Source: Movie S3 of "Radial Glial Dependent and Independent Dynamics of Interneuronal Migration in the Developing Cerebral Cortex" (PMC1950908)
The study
The authors film interneurons and radial glia together in living slices of embryonic mouse cortex, to examine how interneurons move within the cerebral wall and what influence, if any, the radial glial scaffold has on them.

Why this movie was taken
It is one of several showing interneurons near radial glial processes; the text cites it for the intermediate zone region. Embryonic day 16 Dlx5/6-cre-IRES-EGFP cortex: interneurons generated in the ganglionic eminence express EGFP (green). Radial glia are labelled with DsRed2 (red) from a BLBP promoter plasmid electroporated into the cortex; multiple, but not all, radial glia are labelled. Coronal slices, 200 µm thick, confocal, 20× objective. Single narrow panel with black side borders; the yellow arrowhead marks the interneuron of interest. Total length 12.2 h over 62 frames (about 12 min per frame if evenly spaced). No clock, scale bar or orientation label is visible in the frames supplied.

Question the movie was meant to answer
How does the marked interneuron move over time, and how is it positioned relative to the labelled radial glial processes?

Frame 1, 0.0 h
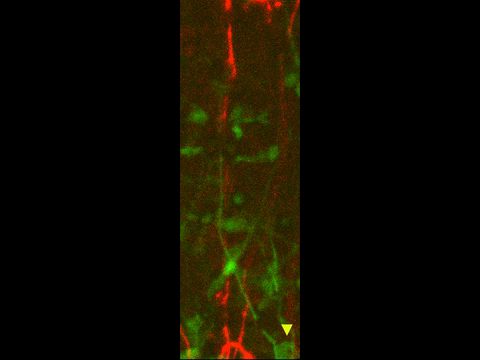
Two cell populations with different origins share this piece of embryonic cortical wall. Radial glia, marked by BLBP-driven DsRed2, are the cortex's resident progenitors, and their long fibres normally span the wall from ventricle to pia and guide newborn excitatory neurons. The EGFP interneurons come from the ganglionic eminence. They are known from other work to enter the cortex tangentially, extending a branched leading process that samples the surroundings before the nucleus is pulled forward in jumps. The experiment asks whether radial fibres also influence interneurons, for instance by offering a track for a turn into radial movement.

At the start, labelled glial fibres run along the length of the panel in broken segments. Some breaks lie under small ring-shaped shadows in the field and others probably where the fibre leaves the optical section, so a break need not be a gap in the scaffold. Several interneurons lie across these fibres, as expected of tangential migrants, while others send processes nearly parallel to them, including one bright, branched cell whose long process runs close beside a fibre. The marked interneuron has a rounded soma at the panel's edge and a short process angled obliquely into the tissue. Only weak DsRed2 signal lies beside it, but unlabelled glia could be present, and proximity alone does not show adhesion. One frame cannot yet show its direction of travel.

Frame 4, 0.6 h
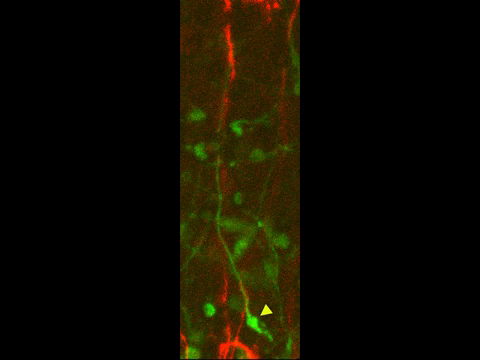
The marked interneuron makes its first clear jump, pulling its soma obliquely inward toward a DsRed2-labelled radial fibre. The soma shifts little until 0.4 h, then covers most of the distance in a single frame interval, narrowing and drawing out a trailing process. That fits saltatory nucleokinesis, in which, from other work, the nucleus is pushed into the leading process mainly by actomyosin contraction at the rear, with some microtubule pulling (PMC4396449). Its brighter EGFP probably reflects movement into the focal plane.

The soma now joins the long process that I earlier assigned to the bright branched cell. That cell has since moved off while the process stayed in place, so it is more likely the marked cell's own leading process, its stretch next to the soma having been hidden by a fixed shadow. The process overlaps the glial fibre for a stretch and then continues near labelled segments. The cell may therefore have been oriented along the scaffold before its soma advanced, though overlap does not prove adhesion.

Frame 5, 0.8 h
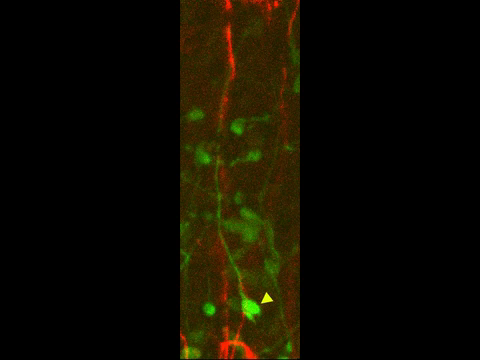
The marked interneuron completes a second, shorter forward step, its soma moving up its own leading process and onto the DsRed2-labelled fibre. The trailing process, nearly a soma length at 0.6 h, is now a short stub, while the soma has become fuller and rounder. This fits rear retraction, probably by actomyosin contraction, with cytoplasm and nucleus gathered into the soma; some of the apparent size gain may come from the cell moving into focus.

The leading process keeps its course, so the soma is following a path laid down earlier. The glial fibre now enters beneath the soma and re-emerges beside the base of the leading process, with signals overlapping along one flank. That strengthens the case for close apposition over a radial stretch, but at this optical resolution it does not prove contact. The fibre itself hardly shifts, so slice drift does not explain the movement. Several interneurons farther along the wall shift or reorient across the fibres, so not all are moving radially.

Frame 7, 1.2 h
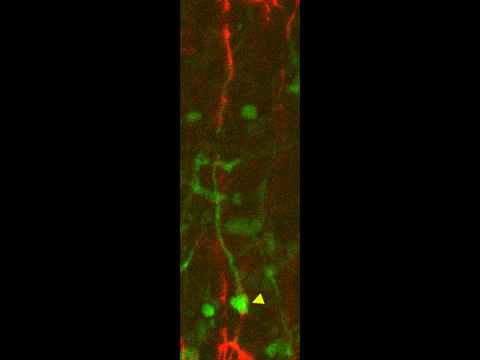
The marked interneuron shifts mainly sideways across its DsRed2-labelled glial fibre, with little net advance along it. Its trailing stub is gone by 1.0 h, which fits completed rear retraction. The fibre, which entered beside one flank of the soma at 0.8 h, lies under its middle at 1.0 h and along the opposite flank at 1.2 h. The fibre itself barely moves, so the soma is repositioning, probably by being drawn into line with its leading process, and is not locked to one side of the fibre. Continued overlap still fits close apposition but does not prove adhesion.

The leading process keeps its radial course but looks thicker and slightly bent near the soma. Cytoplasm may be moving into it before another nuclear step, or slackening tension or a focus change could explain this.

Farther along, other interneurons send branches across this process and the glial path, showing that both radial and transverse orientations coexist here.

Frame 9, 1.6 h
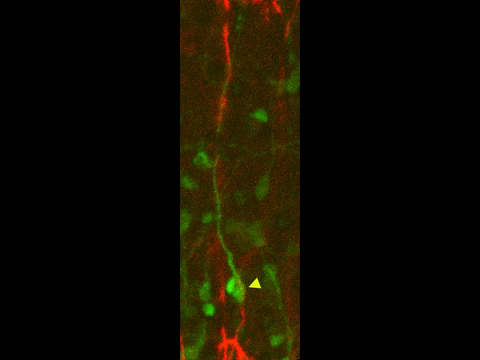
The marked interneuron resumes its advance, moving its soma along its leading process by nearly a soma length while a DsRed2-labelled fibre stays along one flank. By 1.4 h the soma has mainly changed shape, tapering into the process; most of the displacement follows by 1.6 h. This order supports the earlier suggestion that the process base was being prepared for a nuclear step. Microtubule pulling and rear contraction probably drive it, though neither is visible.

The soma leaves a longer stretch of fibre exposed behind it, and EGFP and DsRed2 still overlap along its flank, so the step runs nearly parallel to the glial path. The fibre hardly moves meanwhile, so the advance belongs to the cell. The soma now looks two-lobed, perhaps because nucleus and cytoplasm are shifting unevenly, but a second overlapping cell is possible.

The leading process keeps its course while the transverse branches crossing it withdraw or leave focus, so its radial orientation outlasts those encounters.

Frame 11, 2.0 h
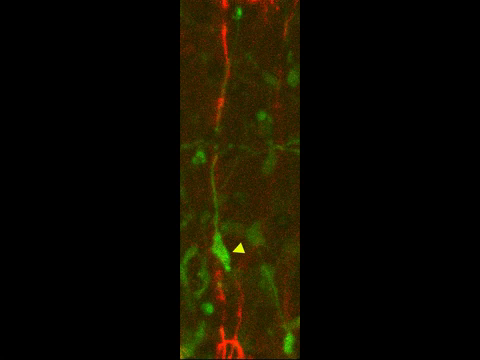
The marked interneuron keeps advancing through two consecutive intervals without a pause, and in doing so leaves one DsRed2-labelled glial process for a neighbouring one. At 1.6 h it lay on the process emerging behind its soma. By 1.8 h it sits between the two, flanking the neighbour, and by 2.0 h it lies ahead of the neighbour's bright segment, clear of the first process. The cell is therefore not bound to a single glial process and may follow its own leading process where that diverges. Very faint DsRed2 signal continues the neighbour's line toward the labelled fibre ahead, so the cell may still be on a dim stretch of the same fibre.

The bend in the leading process straightens as the soma arrives, which fits tension pulling the soma into line. The two lobes resolve into one spindle and no second cell is left behind, making uneven movement of nucleus and cytoplasm likelier than overlap. By 2.0 h the rear narrows into a short trailing stub, probably awaiting retraction.

Transverse processes are again visible across its path farther ahead, yet its course holds.

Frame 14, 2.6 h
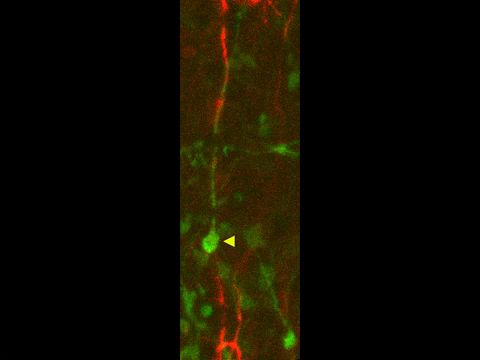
The marked interneuron enters a slower phase, in which it gathers in its rear with little net advance. Its trailing stub shortens sharply by 2.2 h, lingers as an oblique point at 2.4 h, and is gone by 2.6 h, leaving a rounded soma. This order supports the earlier reading of the stub as a rear awaiting retraction, probably by actomyosin contraction, and fits the rest between nuclear steps.

The soma drifts slightly forward and to the side, ending offset from the line of the DsRed2-labelled process behind it. The other glial process, which the cell left by 2.0 h, now shows a faint stretch veering obliquely away, so the cell has not followed it. Farther ahead, the leading process still points toward a labelled radial fibre and overlaps it. The break near the soma falls under a fixed shadow, so the process is probably continuous.

A transverse process ahead gains a bright, spindle-shaped swelling, perhaps another interneuron's soma arriving, so tangential migration continues alongside.

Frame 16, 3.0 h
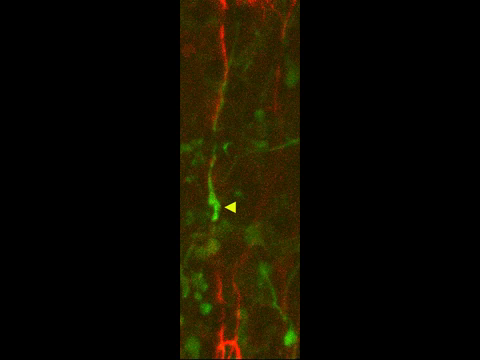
The marked interneuron ends its rest with another rapid step, advancing by more than a soma length almost entirely in the last interval. At 2.8 h the soma had barely moved but was tapering into its leading process. By 3.0 h the cell body is narrow and kinked, with a thickened process base ahead. This repeats the earlier order of front shaping and then translocation. The kink may reflect the nucleus squeezing forward, although a fixed shadow partly covers the soma's rear. A faint rounded body now lies near the soma's former place. It is probably another cell, but a nucleus left out of focus behind an advancing cytoplasmic swelling is possible.

The step carries EGFP straight across the earlier break, which confirms one continuous process. The cell is now clear of the bright DsRed2-labelled segments behind and is nearing overlap with the fibre ahead. A very faint DsRed2 trace joins the two along the cell's line, so it probably still moves beside that fibre.

The transverse swelling fades while its process persists, so that interneuron may have moved on or left focus.

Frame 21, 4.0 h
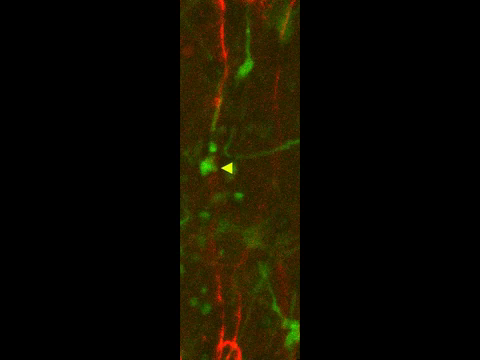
The marked interneuron makes another nuclear step, then slows while it gathers in its rear. Its soma tapers and creeps forward by 3.2 h, then jumps by 3.4 h, broadening with a tail behind it, as if the nucleus had passed the narrow kink. The faint body behind remains separate and brightens as the soma advances, so it is another cell, not the nucleus left behind. The tail is drawn in by 3.6 h, and the soma then creeps on only slightly.

By 4.0 h the soma looks smaller and a bead brightens just ahead of it. This need not be contraction or a cytoplasmic swelling: the bead sits in the centre of a fixed ring-shaped shadow, and the soma's front is reaching the shadow's dark rim. The process beyond overlaps the DsRed2-labelled fibre, which the soma is nearing along that line.

Farther ahead, a second interneuron appears and advances roughly parallel but clear of this fibre, so radial movement need not involve a labelled process.

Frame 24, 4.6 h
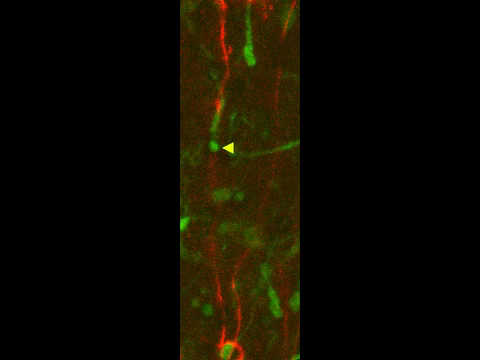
The marked interneuron moves forward by about a soma length, its cell body passing under the fixed shadow. By 4.2 h the soma has left its former place and one bright, compact body with a short tail lies where the bead was. The bright area falls to well under half its 3.8 h value, so most of the cell body is probably hidden by the shadow's dark rim, with its middle showing through. The tail is gone by 4.4 h, consistent with rear retraction. By 4.6 h the central spot is smaller and dimmer while the process ahead thickens beside the DsRed2-labelled fibre, so cell contents are probably emerging on the far side. The apparent stop at one place is therefore not good evidence of a rest.

Faint DsRed2 signal now traces the path behind the soma toward the labelled segments farther back, so the fibre ahead and those segments probably form one fibre that was dim in between.

The second interneuron creeps forward parallel to that fibre. Behind, a bright cluster resolves into two interneurons, one moving obliquely up its own leading process.

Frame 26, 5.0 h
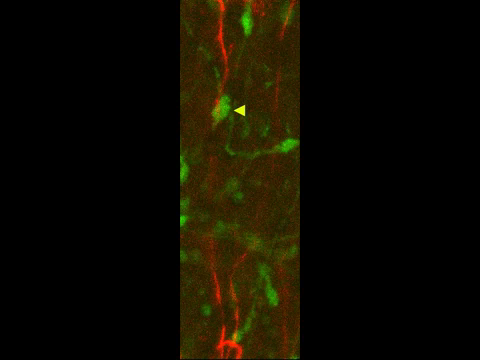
The marked interneuron reappears as a whole cell on the DsRed2-labelled fibre ahead, about two soma lengths beyond its 4.4 h position. At 4.8 h only a small spot remains under the fixed shadow, while the thick process in front extends farther along the fibre. By 5.0 h the spot is gone and a broad, bright soma straddles the fibre, lying mostly on one flank with a short tail behind. The cell body has therefore drawn itself out and then gathered ahead, probably with rear contraction, but the shadow hides when the nucleus moved and how small the cell body really became. Signal overlap again fits close apposition.

Beside the vacated path, a tangential interneuron's process extends a radial branch from a bend, and its soma follows into view. This cell may be preparing to turn, with no labelled fibre along the branch; a fixed shadow also lies at the bend, so its sharpness is uncertain. The second interneuron ahead advances faster, trailing a thin process.

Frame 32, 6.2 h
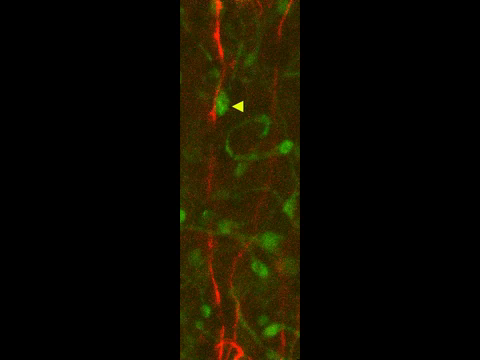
The marked interneuron enters its longest rest so far beside the DsRed2-labelled fibre. It draws in its tail by 5.2 h as the soma settles from straddling the fibre onto one flank, then creeps forward only slightly through 6.2 h. The pause probably falls between nuclear steps, and a new adhesion could prolong it. The second interneuron leaves view by 6.0 h, but a thin process along its track stays in place, pointing at the marked soma and clear of the fibre. Another faint interneuron advances past on a parallel course, so neither the local tissue nor distance from labelled glia blocks movement.

The tangential interneuron's branch reaches the marked soma's flank at 5.2 h, but by 5.6 h it arches away. A small EGFP body already lies beyond the arch, and by 6.2 h the two join as a hook, while the tangential soma stays nearly still. This weakens my suggestion of a radial turn; the process may be exploring, or a second cell may form the hook.

Behind, a different interneuron leaves the base of a labelled fibre in one quick step by 5.2 h and joins the track of the oblique cell ahead.

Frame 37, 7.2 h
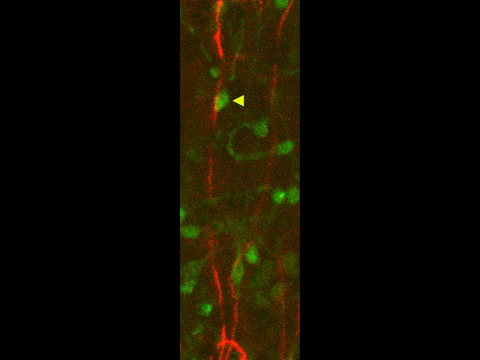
The marked interneuron prolongs its rest beside the DsRed2-labelled fibre, with no clear advance in this hour. It becomes slightly more compact by 7.2 h and its signal overlaps the fibre more, so close apposition persists. In explant cultures, interneurons start a nuclear step about every 31 minutes (PMC7642122), so a rest of two hours is unusually long. Adhesion might hold it there, but an internally timed pause is equally possible. The thin process ahead keeps its place, its near end beside the soma's front.

Elsewhere, another interneuron turns onto a labelled fibre. Its leading process lies along this glial path before its soma arrives obliquely from the side at 6.4 h. The process then extends along the fibre while the soma moves up in stages, jumping about two soma lengths in the last interval. Radial glia could be steering the process, with the nucleus following later. In contrast, a transverse interneuron crosses the other fibre between 6.6 and 6.8 h without joining it, so meeting labelled glia does not dictate a turn.

At the hooked end of the looped process, a soma becomes clear by 7.2 h, while the tangential soma stays put. This supports a second cell in the loop.

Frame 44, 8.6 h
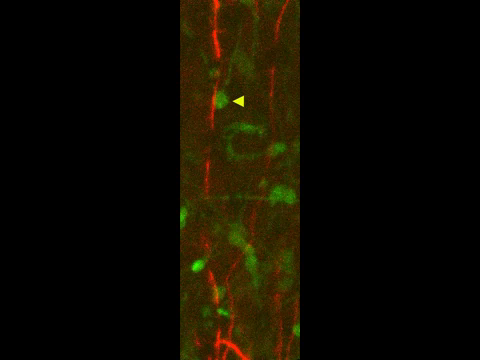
The marked interneuron remains parked beside the DsRed2-labelled fibre, extending its rest beyond three hours. Its soma rounds up and overlaps the fibre less by 8.6 h but stays along the same flank. The thin process that has lain ahead since the second interneuron passed now reaches almost to its front, angled away from the fibre; it could be the marked cell's leading branch or the other cell's trailing process. A dim interneuron crosses that process after 8.2 h, moving the opposite radial way, from ahead toward the marked cell.

Labelled glia do not hold other interneurons in the same way. The cell that joined the other fibre jumps past its oblique bend by 7.4 h and comes off to the side, then pauses, so the steering suggested at 7.2 h was at most brief. Near the base of the first fibre, a bright interneuron reaches toward it at 8.0 h and part of it lies beyond by 8.4 h. Two fixed shadows cover this spot, so its apparent split from a dimmer body is unreliable. Farther ahead, a straight transverse process lengthens across both glial paths.

In the loop, the rounded soma stretches along the upper limb by 8.6 h, which fits a migrating second cell, although a focus change is possible.

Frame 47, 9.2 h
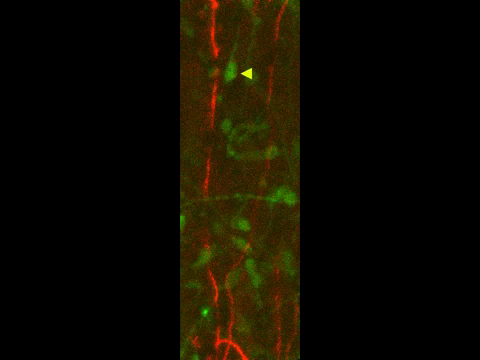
The marked interneuron ends its long rest and leaves the DsRed2-labelled fibre in one rapid nuclear step. At 8.8 h the soma is still beside the fibre but tapers into the thin, angled process, whose base has thickened. The process is therefore most likely the cell's own leading process, although it runs along the track the second interneuron took. By 9.0 h the soma has jumped more than its own length along it, drawing out a short tail that is mostly gathered in by 9.2 h. The cell still moves roughly parallel to the fibre, but with a clear gap between them, so close apposition is reversible. A small EGFP spot stays beside the fibre at the vacated site. It may be a rear remnant held by adhesion, or another cell's process. The dim interneuron travelling the opposite way draws level with the marked cell by 9.0 h.

In the loop, the soma moves from the upper limb to its corner and rounds up, supporting a second migrating cell. Behind, the oblique group separates into distinct somas, and one interneuron moves up onto a labelled segment. The cell that had reached across the first fibre's base is back on its near side by 9.0 h, so it has not crossed. The transverse process extends past the first fibre without turning.

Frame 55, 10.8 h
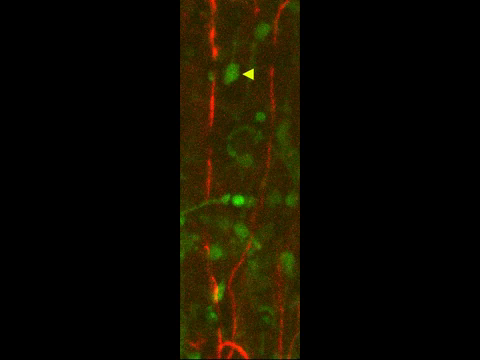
The marked interneuron returns to rest, but now in the gap between labelled fibres. Its soma makes no net advance through 10.8 h, becoming broader and rounder as its leading process thins and fades, either by retracting or by leaving focus. The EGFP spot at its vacated site fades by about 10 h. Because it pauses without a labelled fibre at its flank, adhesion to that fibre is not needed for a long stop. This favours an internally timed rest, although unlabelled glia could still touch it. Ahead of it, another interneuron enters by 9.8 h from the opposite radial direction, behind a process already pointing toward the marked cell, and stops.

A transverse interneuron shows contrasting behaviour. Its bright soma enters along the existing process at 10.0 h, spans the second fibre by 10.6 h and is past it by 10.8 h, where a fixed shadow makes it look divided. It crosses without turning, so its leading process, not the glial fibre, predicts its path.

In the loop, the lower soma slides along its own process to the lower arc by 9.4 h. The corner soma disappears by 9.8 h as a swelling forms on the upper limb, and by 10.2 h a round body lies beyond that limb. The second cell has probably reversed and left.

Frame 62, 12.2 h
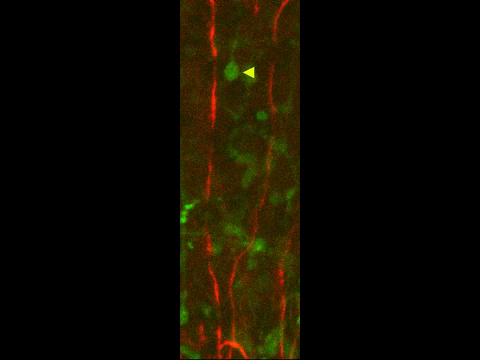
The marked interneuron ends the movie still at rest in the gap between labelled fibres, over three hours after its last step. This pause approaches the length of the one beside the fibre, further weakening adhesion to labelled glia as the cause. By 12.2 h the soma is teardrop-shaped, tapering into a thin leading process with a faint thickening ahead. The process had therefore not been lost, and the cell may be preparing another step, but none is seen.

The interneuron that entered ahead at 9.8 h makes another step after 11.0 h, following the process that already pointed its way, and draws level by 11.4 h, clear of labelled fibres. It keeps to one direction, opposite to the marked cell's, so no reversal is needed. Opposite radial directions therefore coexist, probably set by each cell's leading process.

The transverse interneuron clears the fixed shadow and appears as one whole soma by 11.2 h, then jumps across the first fibre by 11.8 h without turning, leaving beaded EGFP, perhaps its trailing process. Another interneuron comes off its labelled segment by 11.2 h. The first fibre's segments now line up as one fibre along the marked cell's earlier route. Labelled fibres can accompany migration, but they neither dictate direction nor hold cells permanently.

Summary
Interneurons born in the ganglionic eminence move through a cortical wall spanned by radial glial fibres. Each extends a leading process, then moves its soma along it in jumps, probably by rear actomyosin contraction with some microtubule pulling. The marked interneuron enters obliquely, joins a DsRed2-labelled fibre by 0.8 h and follows its long leading process radially. It changes glial processes at 1.8–2.0 h, then steps at 3.0 and 3.4 h, often tapering in front before the soma moves and drawing in its tail afterwards. Between 4.0 and 5.0 h it advances about three soma lengths, partly hidden by a fixed shadow. From 5.2 to 8.8 h it rests against a labelled fibre. At 9.0 h it leaves in one jump along an angled process, then rests in the gap between fibres until 12.2 h. Meanwhile, other interneurons cross labelled fibres without turning (6.8 and 11.8 h), join one briefly (6.4–7.4 h), or move radially in either direction away from labelled glia.

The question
The movie answers the question partly. It shows clearly that the marked interneuron moves radially in jumps separated by rests, and that its soma lies close to labelled glial processes for much of the route (0.8–1.8 and 5.0–8.8 h). Between 2.0 and 5.0 h it probably follows a dim stretch of the same fibre, whose segments line up by the end. It also changes processes at 2.0 h and ends clear of labelled fibres (9.0–12.2 h). This fits glia serving as an optional, reversible track. It does not prove contact or guidance, because optical resolution is limited, many glia are unlabelled and no fibre was perturbed. Small ring-shaped shadows fixed in the field also interrupt fibres and distort somas passing them. Without an orientation label, pial or ventricular direction is unknown.

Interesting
The marked interneuron makes two rests of more than three hours, one against a labelled fibre and one away from it. In explant cultures, nuclear steps start about every 31 minutes (PMC7642122). An internal timer or local signals may set such pauses, more than glial adhesion. Confidence is low to moderate: one cell, and the second rest is cut off by the movie's end. Calcium imaging and pause statistics in sparsely and densely labelled glia would test it.

The marked cell leaves its fibre at 9.0 h along a thin process that had lain there since about 5.2 h, when a second interneuron trailed it. Interneurons may reuse each other's paths. Confidence is low, because the process could have been the marked cell's own from early on. Labelling single interneurons in different colours would test it.

An interneuron enters from the opposite radial direction at 9.8 h and draws level with the resting marked cell by 11.4 h, and a dimmer one did so at 8.2–9.0 h. Neighbouring interneurons may read opposite directions from the same tissue, probably through their leading processes. Confidence is moderate for opposite movement, low for its cause. A polarity marker with volumetric imaging would test it. A cell in the loop may also reverse near 10 h, but focus changes and shadows make this uncertain.

